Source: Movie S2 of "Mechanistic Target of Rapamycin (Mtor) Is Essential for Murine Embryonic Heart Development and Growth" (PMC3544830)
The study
The authors delete Mtor, a kinase that regulates cell growth and metabolism, in mouse heart muscle cells using Cre driven by the α-myosin heavy chain promoter, and study the embryonic heart.

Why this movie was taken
It shows the heart of one knockout embryo (CMtorKO: α-MHC-Cre, Mtor fl/fl) at embryonic day 14.5; a separate movie shows a control. The pregnant mouse was anaesthetised with isoflurane on a heated stage and the embryo imaged in the uterus with a 40 MHz probe (VisualSonics 660). Single greyscale panel with no fluorescent marker: brighter means stronger echo, dark means little echo. Right-hand ruler is depth in mm (about 3 to 9). The printed clock runs from 1:03:57 to 1:04:01 PM, about 4 s over 130 frames. The green trace and 483 BPM readout are not explained in the paper; they may come from the mother. The paper does not label structures in this movie.

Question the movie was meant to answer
How do the heart and the space around it look, and how does the heart move, in a live knockout embryo?

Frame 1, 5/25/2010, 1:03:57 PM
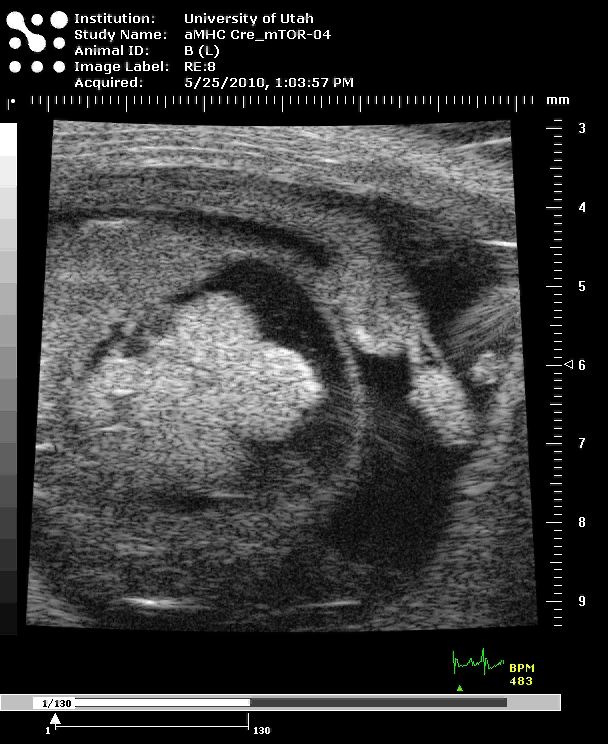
The embryonic heart at E14.5 has to pump through the placenta and body while it is still building muscle. Its cardiomyocytes multiply and thicken the ventricular walls, and mTOR normally supports this by linking nutrient and growth-factor signals to protein synthesis and metabolism. Cre removes Mtor only from heart muscle, so the movie probes whether this heart can still sustain the circulation.

Here the heart is most likely the strongly echogenic, two-lobed mass in the chest, its lobes perhaps the two ventricles. Walls and lumens are not separable, probably because nucleated embryonic red cells make blood scatter strongly at 40 MHz, so wall thickness cannot be judged. A nearly echo-free crescent, roughly 0.5 to 0.7 mm at its widest, separates the mass from the thin curved body wall; beyond that wall lies another dark space, probably amniotic fluid. The pericardial cavity normally holds only a thin film, so this looks like a pericardial effusion. In other embryos, such fluid often accompanies failing pump function and raised venous pressure, but leaky vessels or poor lymphatic drainage could also contribute. One still frame cannot show contraction, and the 483 BPM readout may be the mother's.

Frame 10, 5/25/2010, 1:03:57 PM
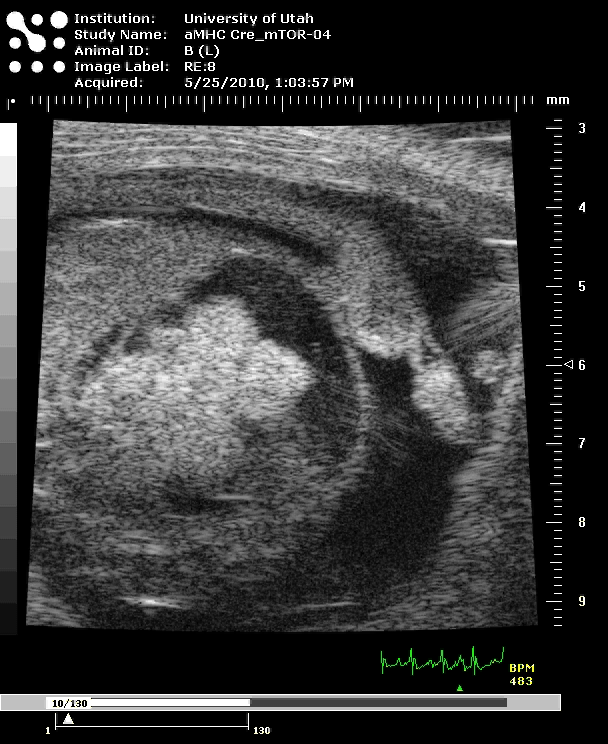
The heart is beating: its outer surface draws inward, most likely as the ventricular cardiomyocytes shorten in systole. Over about 0.16 s, the lobe nearest the thin body wall pulls its tip in by roughly 0.14 mm and its deep edge rises by about 0.2 mm; the lobe then stays drawn in. The middle bulge sinks by nearly 0.1 mm over the same time, so it may be ventricular too. The opposite shoulder does the reverse: its surface, low at first, swells with echogenic tissue within about 0.13 s, as an atrium would while it refills during ventricular systole. A dark pocket opens between that shoulder and the sinking middle bulge, probably pericardial fluid moving into the space given up. The fluid rim persists, with a few tiny echoes in it that may be suspended cells or protein, which supports an effusion.

The Mtor-deleted muscle can therefore still contract, although one slice cannot show how much blood it ejects. In the last two frames the overlying maternal layers shift too, so further change there may be partly a change of plane.

About two beats passed on the trace with only one inward movement, which suggests the 483 BPM is the mother's.

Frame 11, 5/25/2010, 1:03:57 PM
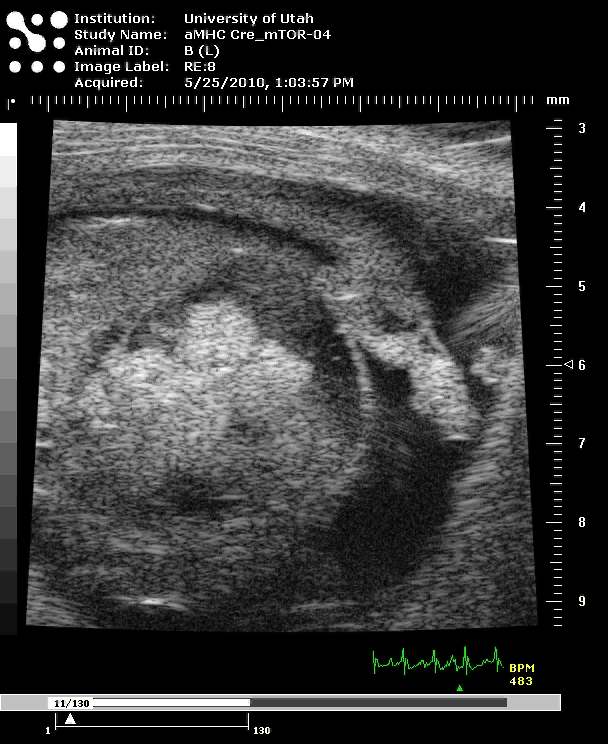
The mother, rather than the embryonic heart, probably drives most of this change: in about 0.03 s the maternal layers, the embryo's chest wall and the soft tissue outside it all change together, as they would if a maternal breath pushed the embryo through the imaging plane. Cardiomyocyte shortening could not reshape tissue outside the chest, so the lobe's thinner, less echogenic deep part cannot be read as a contraction, although some systolic motion may be hidden within it.

The neighbouring slice is still informative. Fluid separates the heart from the chest wall by roughly 0.5 mm beside the lobe tip and still contains a small echo, so the probable effusion has some depth and is not confined to one section. Nearer the mother, the rim turns hazy, probably because the beam now includes its tissue border; fluid loss is implausible this fast. The Mtor-deleted heart's pumping strength therefore remains unresolved in this interval.

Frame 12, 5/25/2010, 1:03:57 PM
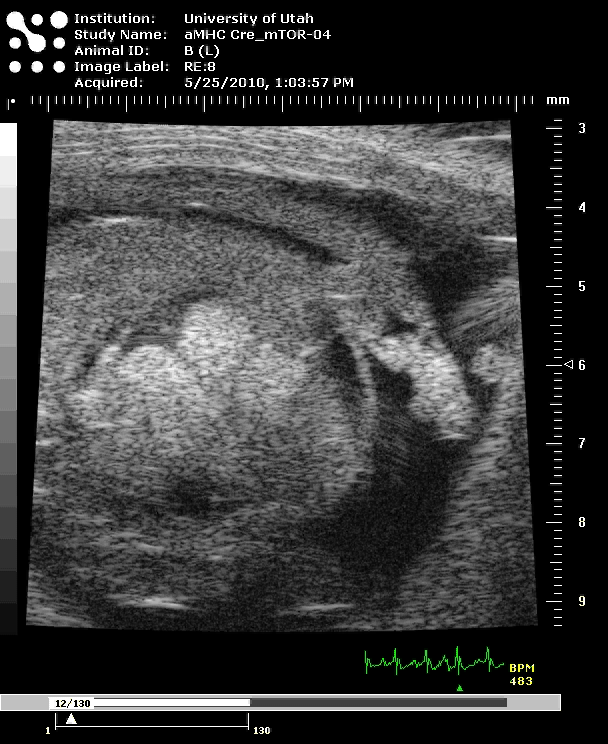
The mother's movement, probably a breath, still seems to be carrying the embryo through the imaging plane; the Mtor-deleted heart cannot be credited with this change. In about 0.03 s the maternal layers, chest-wall tissue and heart outline shift together again. The heart's lobe near the thin body wall loses its sharp, echogenic tip, and moderately echogenic tissue takes up much of the space where the rim lay. This is probably neighbouring thoracic tissue or the lobe cut obliquely, since cardiomyocyte shortening would not fill that space.

Fluid remains as a narrower wedge, about 0.3 to 0.4 mm across, against the chest wall, while a clearer echo-poor gap follows the heart's opposite shoulder. Pericardial fluid can shift around the heart but cannot be absorbed this fast, so the probable effusion looks uneven and changes in width with the section. A single rim width is therefore a poor measure of its volume, and this interval gives no reliable estimate of contraction.

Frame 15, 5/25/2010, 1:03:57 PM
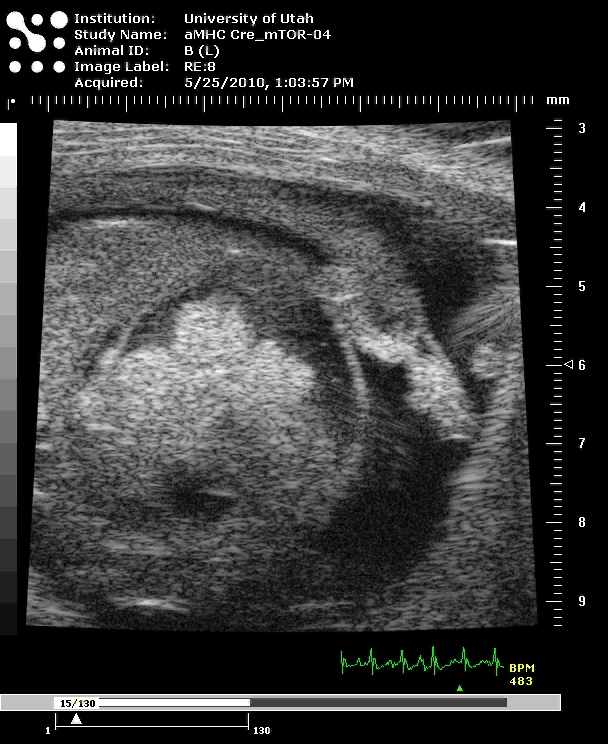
The mother's breath, if that is what moved the embryo, now appears to be ending, and the imaging plane returns through the Mtor-deleted heart. The fluid wedge first thins further, the section then resembles the one where this interval began, and in the last 0.03 s or so the rim reopens. A small echo-poor pocket in the tissue outside the chest disappears at the same time. This out-and-back sequence fits displacement and recoil, and weakens any reading of the lost rim as heart filling or fluid movement.

The probable pericardial effusion is again about 0.4 mm wide beside the lobe tip, and its echo-poor space now follows the heart's near surface to the opposite shoulder, so fluid surrounds much of the heart in this section. The heart now shows three rounded bulges; the one at the opposite shoulder could be an atrium, which would leave the lobe and the middle bulge as the more likely ventricular parts. Cardiomyocyte shortening still cannot be separated from the plane change.

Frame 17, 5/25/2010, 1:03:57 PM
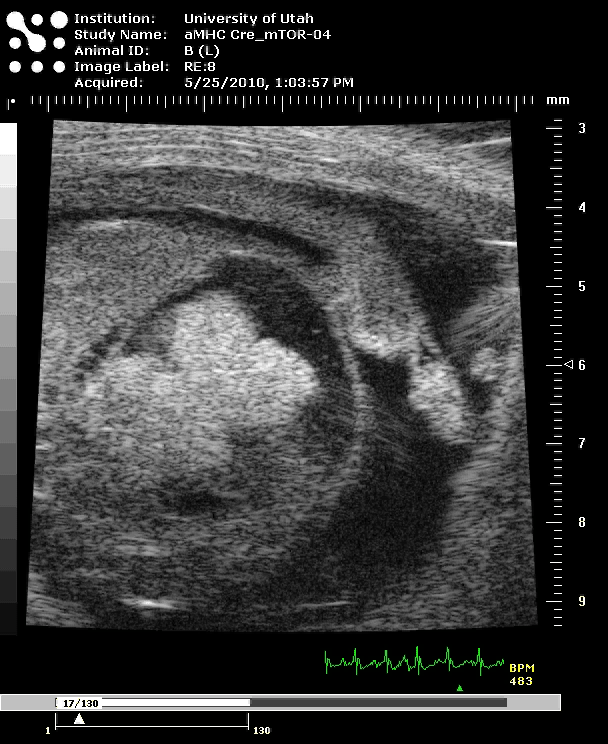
The mother's recoil, probably the end of a breath, still seems to be carrying the imaging plane back through the Mtor-deleted heart. Over about 0.06 s, chest-wall and outside tissues change along with the heart, so cardiac motion alone cannot explain the view. The lobe nearest the thin body wall regains its blunt tip and sharp deep edge, with an echo-poor recess beneath it where tissue had seemed to merge. Its recovery supports an oblique cut, rather than a structural change, as the cause of its earlier blurring.

The probable pericardial effusion now forms a continuous layer over the heart's near surface. It measures about 0.3 to 0.4 mm there and beside the lobe tip, but roughly 0.6 to 0.8 mm in the groove between two bulges, as free fluid would if it filled the heart's contours. A small echo remains suspended in it. The tip moves outward slightly, perhaps as the chamber fills, but plane motion could produce the same shift.

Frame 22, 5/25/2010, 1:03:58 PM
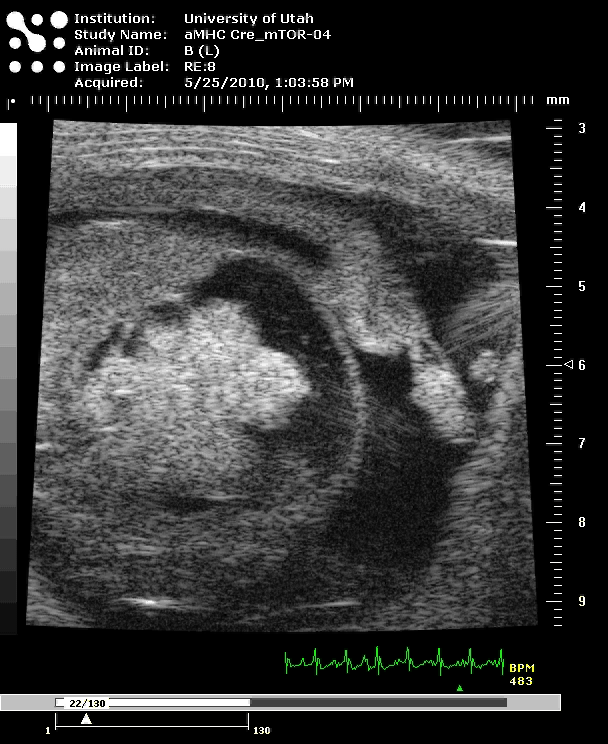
The heart itself is probably driving most of this change, a ventricular contraction, although the view is still settling after the mother's movement. The lobe near the thin body wall keeps its tip out for about 0.06 s, then draws it in by about 0.13 mm in roughly 0.1 s, leaving a sharper echo-poor recess beneath it. The middle bulge sinks by about 0.09 mm, starting before the tip moves, so the two bulges may both be ventricular, the tip simply retracting last. Meanwhile the opposite shoulder swells with echogenic tissue, the opposite movement, as an atrium would when it refills while the ventricles empty. Some rotation of the heart through the slice could still contribute.

The fluid beside the tip widens from about 0.3 to 0.4 mm while the layer over the shoulder breaks into small pockets, as free pericardial fluid would redistribute around a beating heart. The layer's earlier continuity therefore depended on beat phase or section. The Mtor-deleted myocardium evidently still moves, and the trace passes more than one beat without the lobe returning, further support for a maternal source.

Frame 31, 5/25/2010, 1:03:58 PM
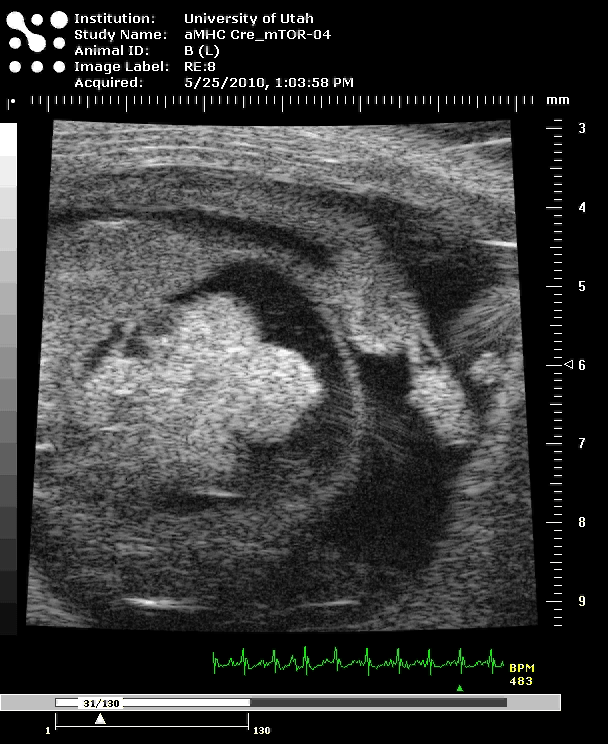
The heart fills its ventricle and then, most likely, its atrium contracts. The chamber nearest the thin body wall refills at a steady pace: its tip moves outward by about 0.15 mm over roughly 0.28 s, its deep edge descends by nearly 0.2 mm, and the fluid beside the tip narrows from about 0.4 to 0.3 mm against a nearly still chest wall. The middle bulge rises gradually with it, by less than 0.1 mm, as another ventricular part would. The opposite shoulder behaves differently. It stays full through most of this filling, then within the last 0.03 to 0.06 s its surface drops abruptly by 0.1 to 0.4 mm. Its inner recess opens and the pocket beside the middle bulge closes. The mother's layers do not move, so a cardiac cause is more likely than a change of plane, and so quick an emptying just as the ventricle is nearly full is what atrial systole would produce.

The Mtor-deleted muscle therefore relaxes as well as contracts, and the probable effusion has not visibly stopped the chamber from expanding. The trace passes just over two beats during this single outward movement, so the embryonic heart is beating far more slowly than 483 BPM. Isoflurane may contribute to that slow rate.

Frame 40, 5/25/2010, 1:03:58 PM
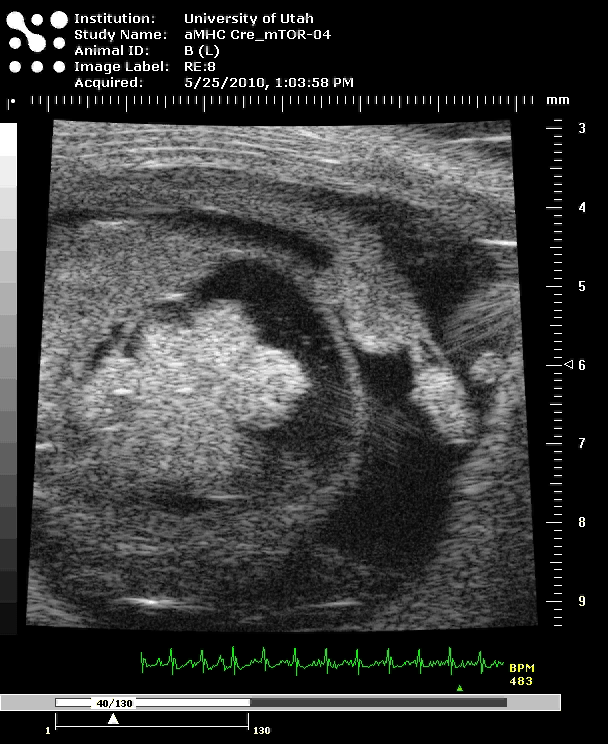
The Mtor-deleted heart passes from atrial emptying into ventricular systole. The opposite shoulder is drawn down at first, as if its atrium had just contracted, and the lobe near the thin body wall holds its tip out for about 0.12 s. The lobe's deep edge and the middle bulge begin to move in slightly earlier. The tip then retracts by about 0.14 mm, mostly over the next 0.12 s, the deep edge rises by about 0.2 mm in all, and the fluid beside the tip widens from about 0.3 to 0.4 mm. The middle bulge sinks by almost 0.1 mm in step, so it is probably ventricular too. As they contract, the shoulder fills again with echogenic tissue and the pocket beside the middle bulge reopens. The chest wall and maternal layers stay still, so muscle shortening explains this better than maternal motion.

This order supports the shoulder as an atrium that empties before the ventricle and refills while it contracts. Inward movements now recur about every 0.5 s, roughly 115 beats per minute. That is slow beside the 200 to 250 quoted for anaesthetised mouse embryos [PMC5709407], though anaesthesia or cooling could contribute. Several small echoes float in the persistent probable effusion.

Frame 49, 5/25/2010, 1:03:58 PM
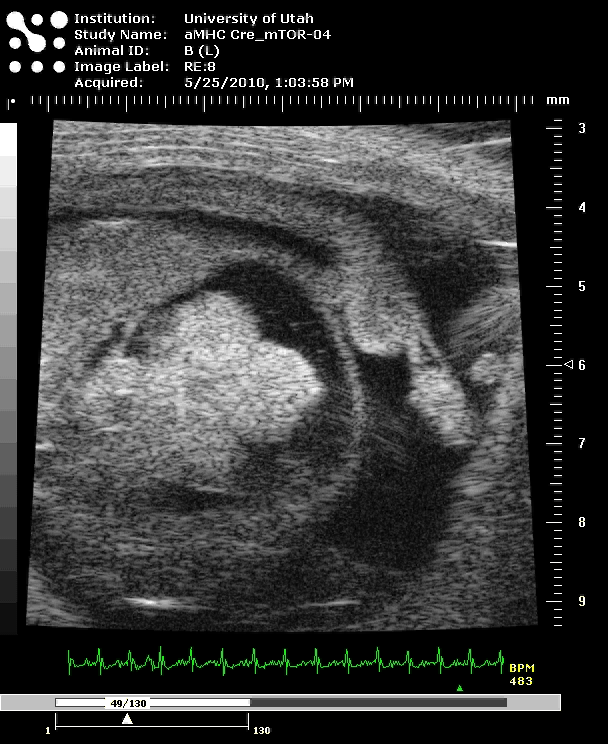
The Mtor-deleted heart refills a second time, and an atrial contraction probably closes the filling. The lobe near the thin body wall pushes its tip outward by about 0.15 mm, mostly steadily over about 0.22 s and then levelling off. Its deep edge descends by about 0.22 mm, and the fluid beside the tip narrows from roughly 0.4 to 0.3 mm against a nearly still chest wall. The middle bulge rises gradually with the lobe, by a little under 0.1 mm.

The opposite shoulder holds its full shape while the lobe gains nearly all of its size, then empties abruptly in the last 0.03 to 0.06 s: its surface falls, dimmer recesses open along it, and the pocket beside the middle bulge closes. The maternal layers stay still, so a breath does not explain this step. Atrial systole at the end of diastole does, and its return at the same point of a second beat suggests that each atrial beat is followed by the ventricle, although a slice cannot show blood flow. Most of the visible ventricular expansion is passive, or at least precedes this atrial step. The probable effusion still leaves room for expansion.

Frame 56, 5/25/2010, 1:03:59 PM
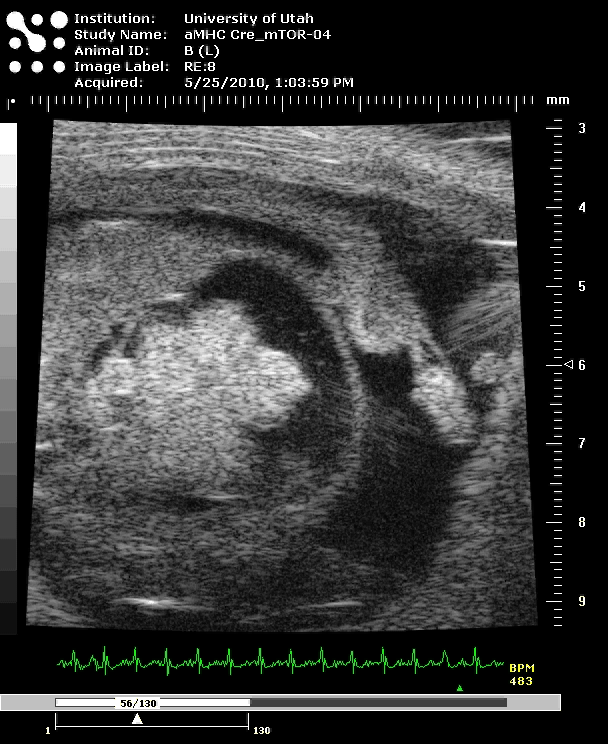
The Mtor-deleted heart contracts again, probably in ventricular systole. The lobe near the thin body wall holds its filled shape for about 0.06 to 0.1 s, then draws its tip in by about 0.15 mm over roughly the next 0.12 s and levels off. Its deep edge rises by about 0.2 mm, and the fluid beside the tip widens from about 0.3 to 0.4 mm. The middle bulge sinks by about 0.1 mm almost in step, which favours its being ventricular too. The opposite shoulder stays emptied for the first 0.06 s, then fills with echogenic tissue as the lobe begins to contract, as a refilling atrium would.

This inward movement follows the last by about 0.5 s, so the slow rhythm looks regular, and its similar size suggests steady shortening from beat to beat. The chest wall and the maternal layers stay still, so the movement belongs to the heart. The shoulder's fluid pockets change shape as the heart's contour changes, consistent with free pericardial fluid.

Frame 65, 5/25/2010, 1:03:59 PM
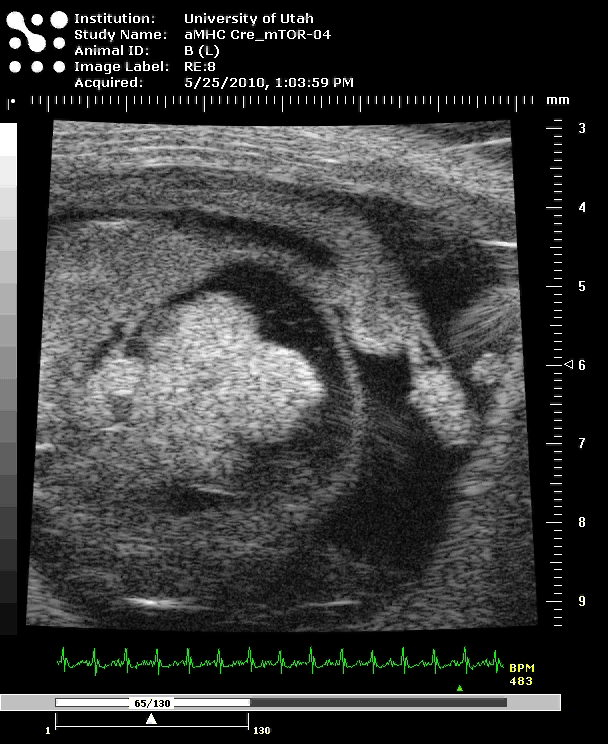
The Mtor-deleted heart relaxes and refills for a third time, and the filling again ends with what looks like an atrial contraction. The lobe near the thin body wall pushes its tip outward by about 0.15 mm, mostly within 0.2 s, then nearly levels off. Its deep edge descends by about 0.2 mm, and the fluid beside it narrows from about 0.4 to 0.3 mm against a nearly still chest wall. The middle bulge rises steadily with it, which supports its being ventricular.

The opposite shoulder stays full through all of this, then drops within about 0.03 s near the end of the interval, opening a dark recess along its inner side and closing the pocket beside the middle bulge. The maternal layers do not move, so the step is cardiac: a fast emptying as ventricular filling finishes, as atrial muscle would produce when it contracts. A rounded dim patch deeper in the shoulder, perhaps a recess or a lumen cut obliquely, remains. Regular filling of similar size argues against severe restriction by the probable effusion.

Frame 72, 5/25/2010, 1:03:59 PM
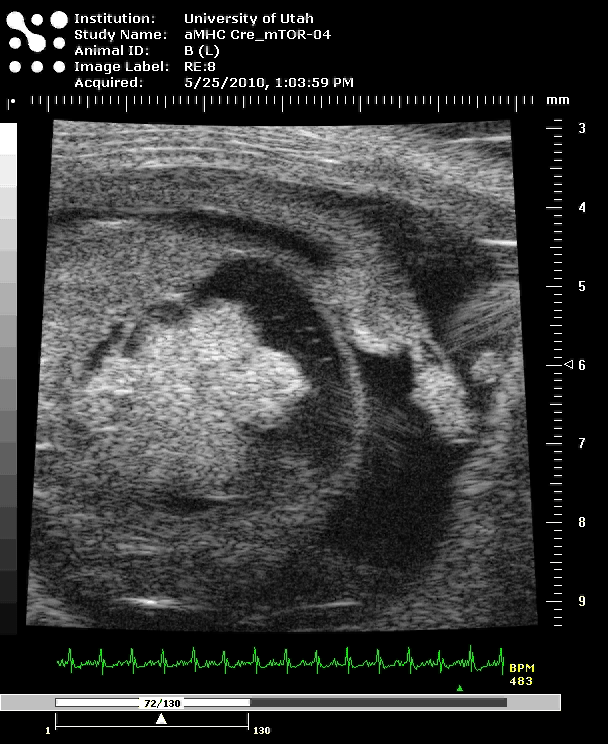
The Mtor-deleted heart moves from the end of filling into another contraction, and the order fits an atrium acting before a ventricle. The opposite shoulder starts the interval already drawn down, as if its atrium had just emptied, while the lobe near the thin body wall stays near its filled size for about 0.1 s. The middle bulge and the lobe's deep edge start inward first. The shoulder then swells again with echogenic tissue over about 0.1 s, and the dim pocket between it and the middle bulge reopens as the bulge sinks away.

The lobe draws in its tip by about 0.14 mm, mostly over the last 0.12 s. Its deep edge rises by nearly 0.2 mm, and the fluid beside the tip widens by a similar amount to the tip's retreat against an almost still chest wall, so cardiomyocyte shortening is the best explanation. The middle bulge flattens and sinks by less than 0.1 mm, again as a ventricle would. The separate dim patch deeper in the shoulder fades as contraction proceeds, perhaps because the refilling atrium closes over it.

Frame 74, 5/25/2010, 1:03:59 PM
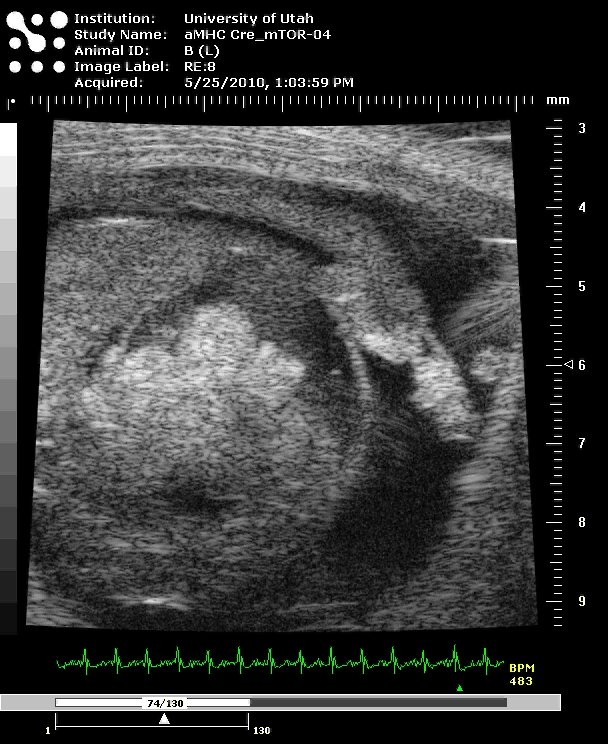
The mother probably takes another breath, which carries the embryo through the imaging plane just after the heart has contracted. The shift begins slightly and then happens mostly within the last 0.03 s, when maternal layers, chest wall and the soft tissue outside it all change with the heart. The Mtor-deleted lobe near the thin body wall loses its rounded deep part to less echogenic tissue, a change that cardiomyocyte shortening would not explain. A very similar displaced view appeared roughly 2 s ago, and its return strengthens the breath explanation; slow, spaced breaths would fit deep isoflurane anaesthesia.

The probable pericardial effusion turns hazy over the heart's near surface, most likely because the slice now grazes the cavity's tissue border. Beside the lobe tip, fluid still measures about 0.6 mm and holds a small echo, so the effusion again extends into this neighbouring slice. Any start of ventricular refilling is hidden by the plane change.

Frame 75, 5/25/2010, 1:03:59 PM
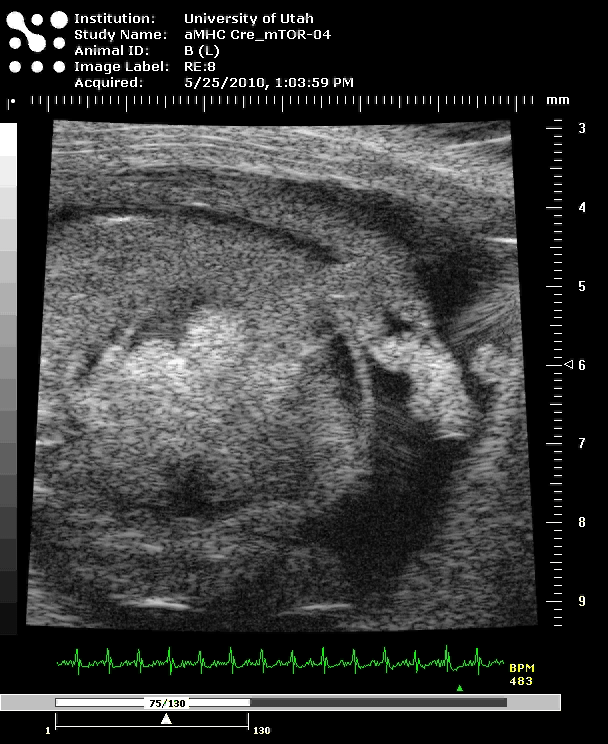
The mother's probable breath carries the embryo further through the imaging plane, so this 0.03 s step says little about the Mtor-deleted heart's own motion. Maternal layers, chest wall and heart outline shift together again. An echo-poor pocket also opens in the soft tissue outside the chest, where cardiomyocyte shortening could not act. The lobe near the thin body wall loses its echogenic tip, and moderately echogenic tissue, probably neighbouring thoracic tissue or the lobe cut obliquely, occupies much of the former rim.

The previous displacement also went from a dimmed lobe to a lost tip and included the same outside pocket. That repeat supports a stereotyped maternal movement over a chance embryonic one.

The probable pericardial effusion persists as a wedge about 0.3 mm wide against the chest wall and as a separate echo-poor space beside the middle bulge toward the opposite shoulder. Its apparent shrinkage from about 0.6 mm is too fast for absorption. Any ventricular refilling remains hidden.

